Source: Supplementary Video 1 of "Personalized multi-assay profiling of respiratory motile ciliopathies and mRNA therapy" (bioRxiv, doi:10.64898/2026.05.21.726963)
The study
The authors grow human nasal epithelial cells from nasal brushings of healthy people and people with primary ciliary dyskinesia. They differentiate them on transwell inserts into ciliated cell-enriched 2D cultures (Notch and BMP pathway inhibitors plus a thin apical liquid layer) and measure the function of the motile cilia with several assays.

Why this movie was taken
It belongs to the 2D bead transport assay in untreated cultures from healthy individuals, probably at day 25 of differentiation (inferred from where the text cites it; the caption gives no details). Polystyrene beads, 15 µm across, were added to the apical surface, where beating cilia can displace them. Single bright-field view, no fluorescent marker; individual cilia are not resolved. The assay is described as filmed at 2.5x at or near the centre of the well, 30 s per well. The file has 23 frames; the frame interval is not stated, and no clock or scale bar is visible in the frames supplied.

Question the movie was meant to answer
Do beads on the surface of the culture move, and if so, how fast and along what paths?

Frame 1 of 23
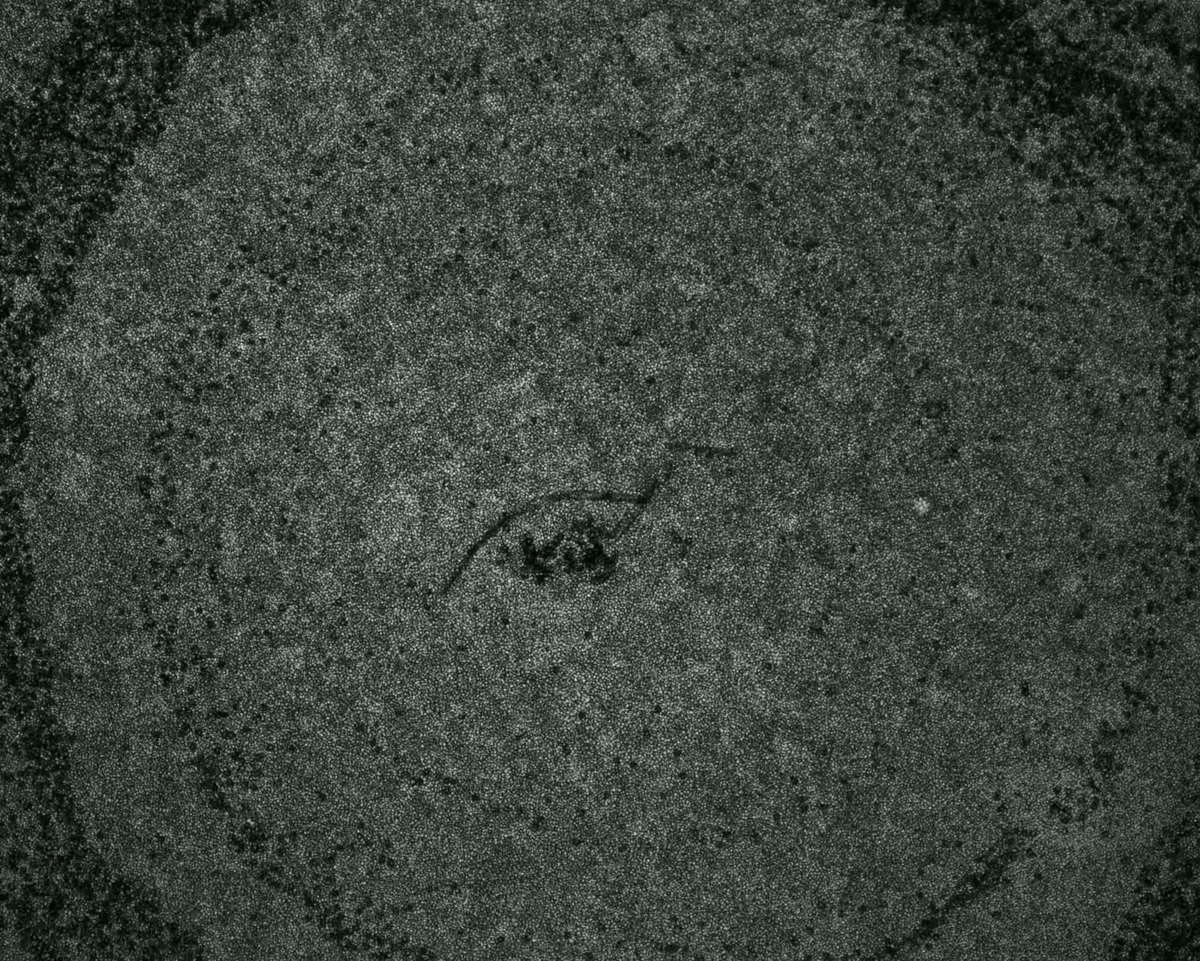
The nasal epithelium forms a continuous sheet whose multiciliated cells normally propel the fluid above them. Dynein motors slide the microtubule doublets inside each cilium, producing an asymmetric beat of several strokes per second. Neighbouring cilia must beat in roughly the same direction to add up to net transport, which clears mucus in the nose. The Notch and BMP inhibitors enrich this culture for ciliated cells, and the 15 µm beads test what their combined beating achieves: bead speed depends on beating, ciliated-cell coverage and mucus, while bead paths report alignment across many cells.

The sheet looks confluent, with a fine cobblestone texture that is probably the cell mosaic and no obvious gaps. Dark particles, most likely beads with perhaps some shed cells, lie sparsely over the central epithelium, crowd its periphery and form partial arcs inside that rim. A clump sits near the middle beside a curved strand, which could be mucus or a fibre. This roughly concentric pattern would fit cilia already driving a circular flow, as cultured airway epithelia are known to do, but bead loading, swirling of the dish or a curved meniscus could also leave it. One frame cannot show transport; coherent bead displacement in later frames would.

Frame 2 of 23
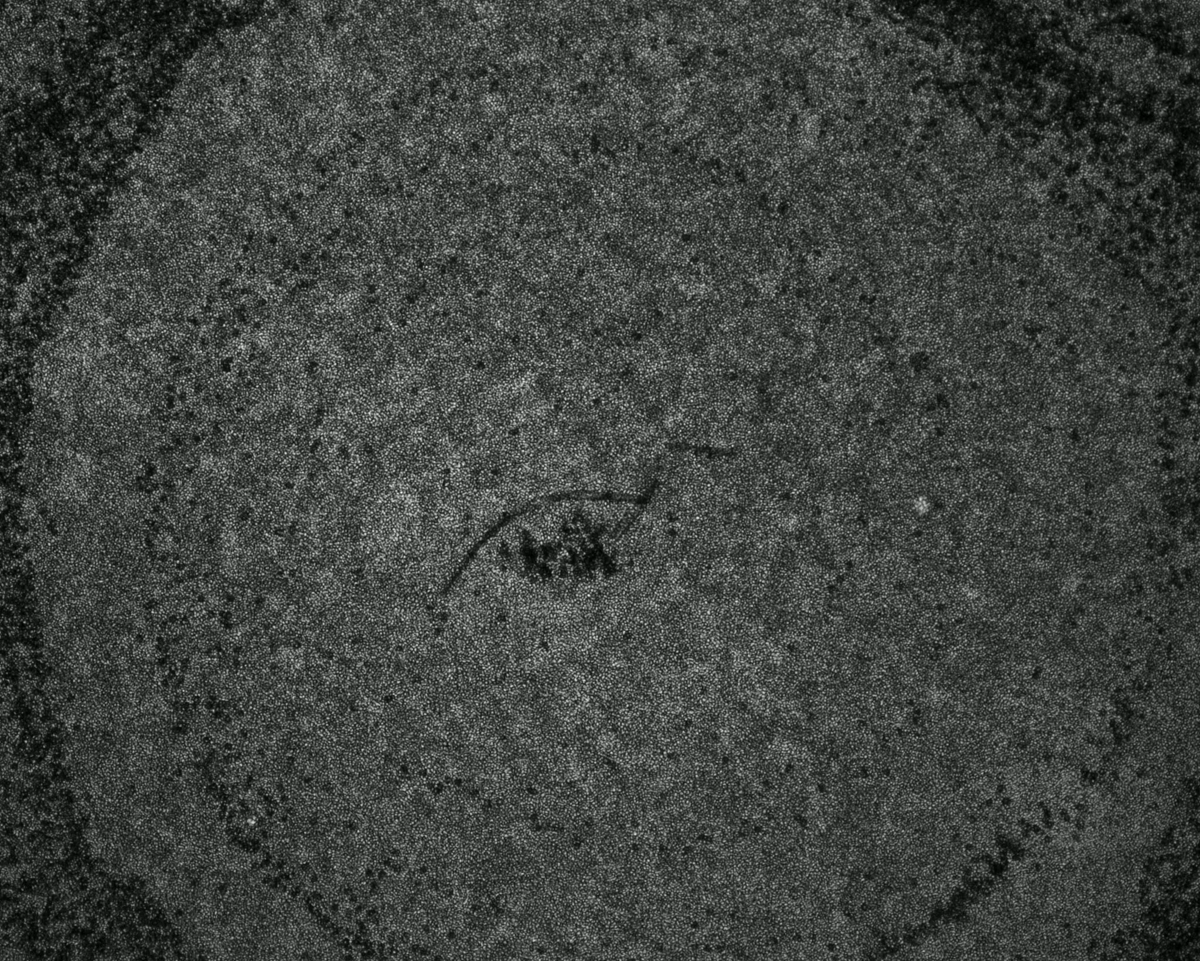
The ciliated epithelium is probably driving fluid across its apical surface. Many beads have changed position, while the cell mosaic, the curved strand and a bright spot in the sheet stay in place. Beads therefore moved relative to the cells, which rules out stage drift. The beads are displaced on several sides of the centre while the arcs and crowded rim persist, so they seem to travel along the ring rather than scatter. That would require cilia aligned across many cells, and it supports the circular flow suggested earlier, although residual swirling from bead addition is not excluded.

Some clusters can be paired tentatively as an anticlockwise shift, but the beads look too alike to confirm direction from two frames, and speed needs the frame interval. The central clump stays beside the strand with its outline slightly rearranged. It may sit where a rotating flow is slowest, or mucus may hold it to the surface.

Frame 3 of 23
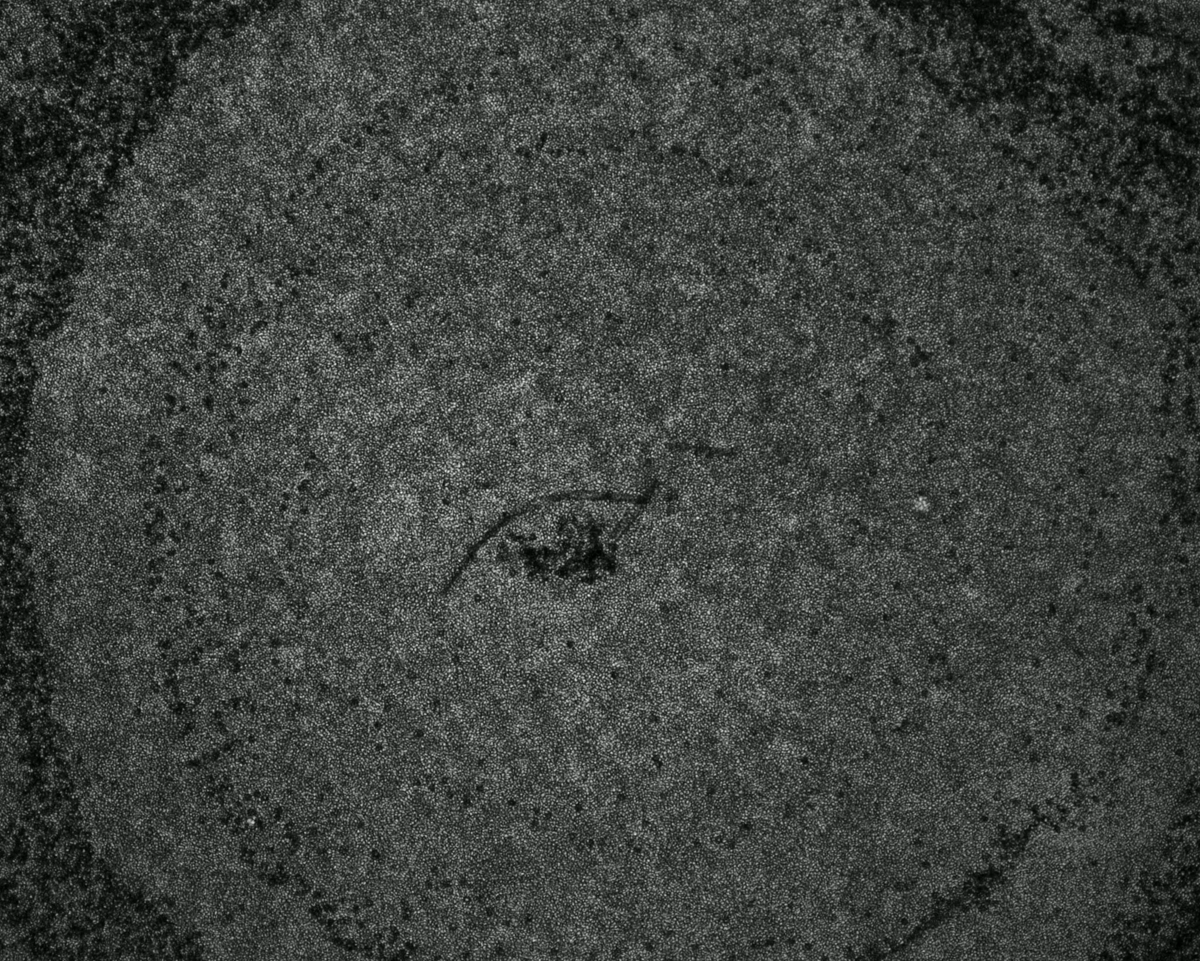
The ciliated epithelium is probably sustaining a circular flow, and its direction is clearer. Bead groups on the right shift up the ring, those along the top shift toward the left, and those on the left shift down. Together these make the anticlockwise path suggested earlier more likely, with bead patterns turning about 7 degrees in this step, as in the one before. The cell mosaic and bright spot remain fixed beneath them.

Such a path requires neighbouring patches of cells to beat in directions that change gradually around the sheet. In human bronchial cultures, cilia reorient slowly along the mucus they move (PMC7242329), and swirls lie above cilia in circular order whatever the shape of the chamber (PMC5799192), so a round insert need not be the cause here. There is no obvious slowing, and swirl left by bead loading should decay quickly in a thin liquid film, so continued motion would favour ciliary drive.

The central clump rearranges slightly but stays beside the stationary strand, compatible with a slow vortex core or mucus tethering.

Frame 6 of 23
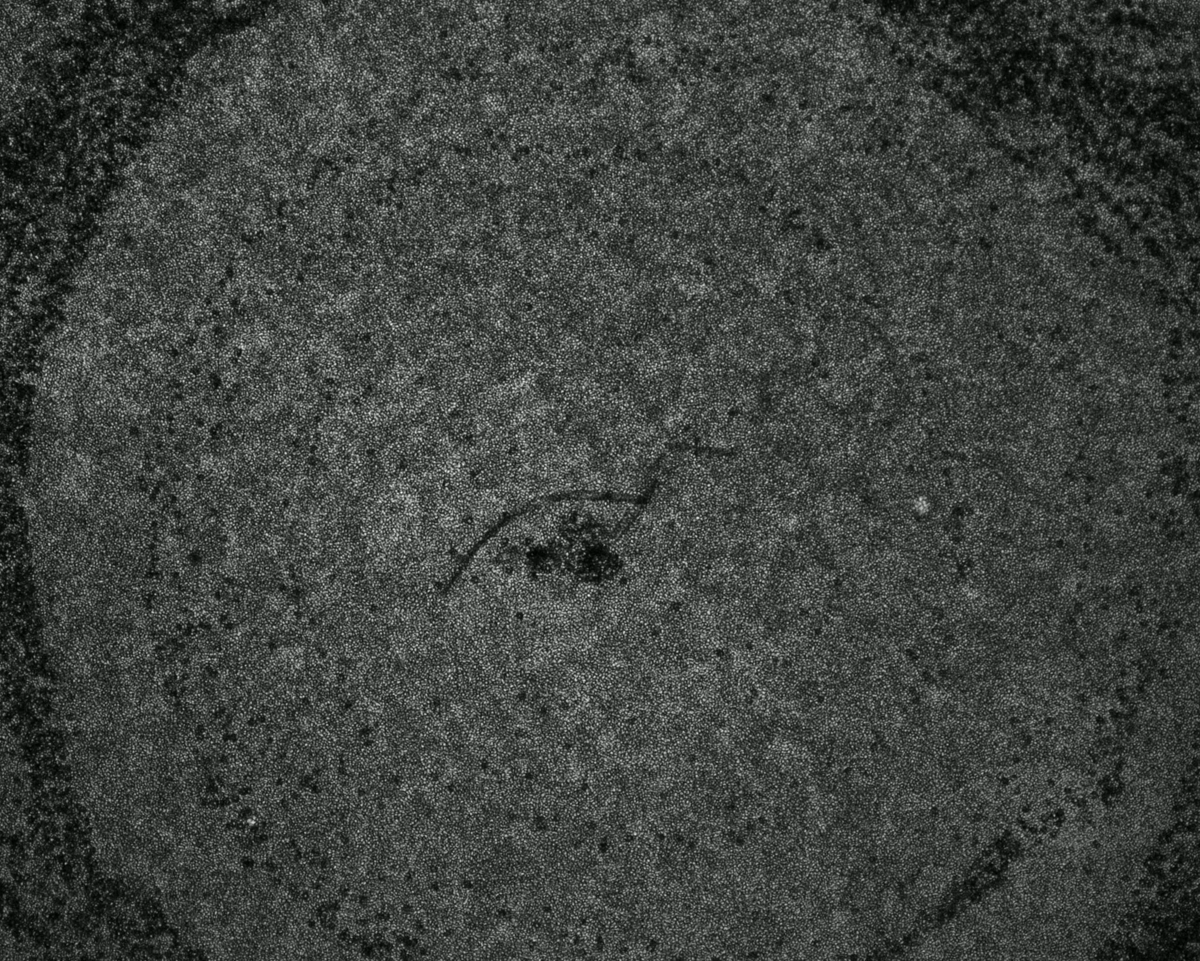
The ciliated epithelium is sustaining a vortex, and one bead group now gives the direction more firmly. A two-part cluster on the right swept up and toward the left, covering roughly 20 degrees of arc around the central clump while staying at almost the same distance from it. Bead patterns at that distance turned about 7 degrees in each of the three steps, so the pace was even. A constant radius with no sign of decay fits cilia whose beat directions turn gradually around the sheet and keep pushing the fluid. Residual swirl now seems less likely, though a timed speed would be the better test.

The cell mosaic stays fixed. Beads in the crowded rim on the left travel down it while its outline persists, so the rim is a moving stream and not a stuck deposit. The central clump again only rearranges, as expected at a slow vortex core or if mucus holds it. The strand stays fixed too. A pair of beads climbs slowly past its right tip over these frames, more slowly than beads farther out, so fluid moves close to the core but gently.

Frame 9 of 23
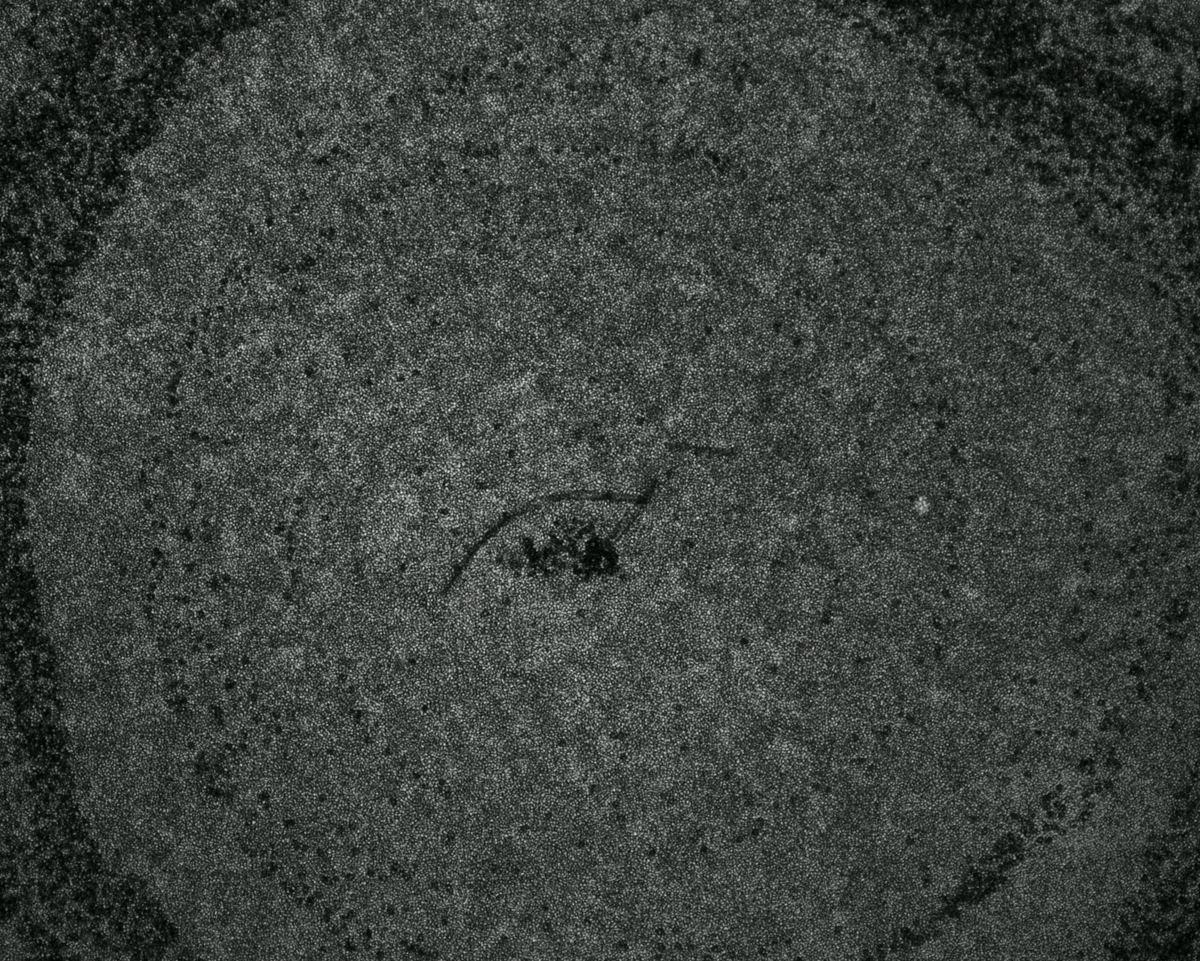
The cilia are still driving the anticlockwise vortex at an even pace. The two-part bead cluster I followed earlier moved farther along the top and now heads almost straight left, turning about 20 degrees around the central clump in similar steps at nearly constant radius. It covered about the same angle over the previous three frames, so the flow shows no sign of running down; if frames are evenly spaced, this favours sustained ciliary work over residual swirl. Bead strings on the left descend, which strengthens the weakest part of the circuit.

Beads nearer the centre turn through a larger angle, about 26 degrees over these three frames against about 17 near the outer track, because both cover nearly the same distance. The liquid therefore does not rotate as one disc: inner beads overtake outer ones and the layer is sheared. In bronchial swirls carrying mucus, angular speed was instead often constant across the disc (PMC5799192), so the layer here is probably watery or its ciliary drive rather uniform.

The central clump keeps its place with small rearrangements beside the fixed strand.

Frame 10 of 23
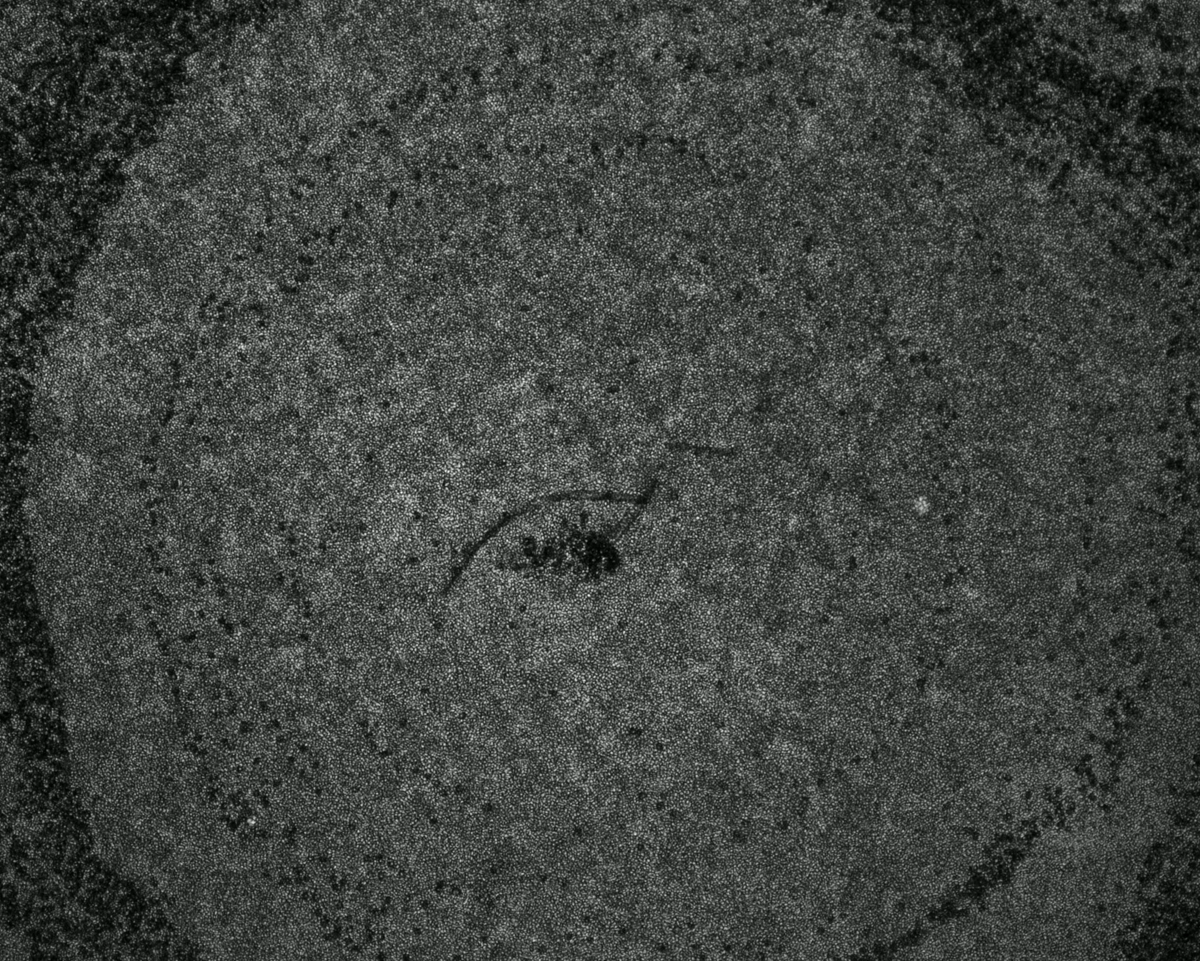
The ciliated epithelium keeps the anticlockwise vortex turning, and the right side now gives a cleaner one-frame step. Two neighbouring bead groups there climb together and lean slightly toward the centre, past a bright spot in the cell sheet that does not move. Matched tentatively, they turn roughly 7 degrees around the central clump, about the pace of the earlier cluster (some 20 degrees per three frames). Beads on the lower left continue down and toward the right by a comparable angle. With opposite sides turning alike, the drive is probably spread around the sheet rather than coming from one strongly beating patch, although viscous coupling in the fluid would smooth out local differences between cells.

At the lower right, the bead-rich arc persists while its beads regroup and extend up the ring, which suggests that it marks a shared flow path rather than beads stuck to mucus. The central clump rearranges in place, and the gap in the strand remains.

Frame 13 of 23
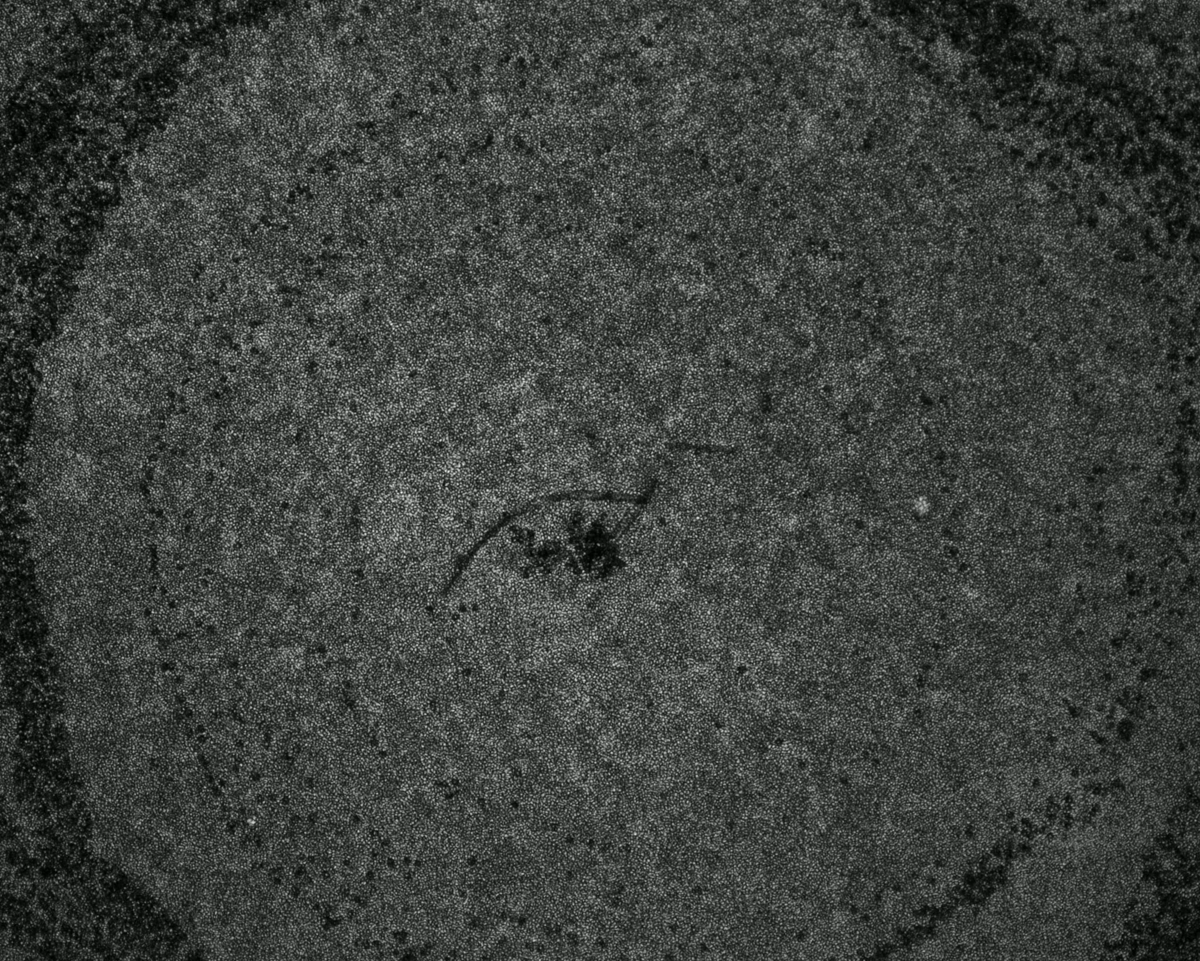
The cilia are keeping the vortex turning at the same pace, now with three parts of the circuit in agreement. Over these three frames a bead cluster on the right climbed to the upper right, the string on the left descended in similar steps, and the dense group at the lower left swept down and right. Each best match turns about 20 degrees around the central clump at a similar radius, while the bright spots in the cell sheet stay put. Cilia under this ring therefore probably supply a balanced push, with viscous coupling smoothing local differences. The unchanged pace again argues against decaying swirl.

On the left, beads descend nearly in single file inside a bead-poor band, as expected if they share a streamline.

The central clump opens a clearer gap between its left lobe and main mass without travelling. That fits loosely held beads or mucus nudged by weak flow at the core, rather than one rigid, stuck aggregate.

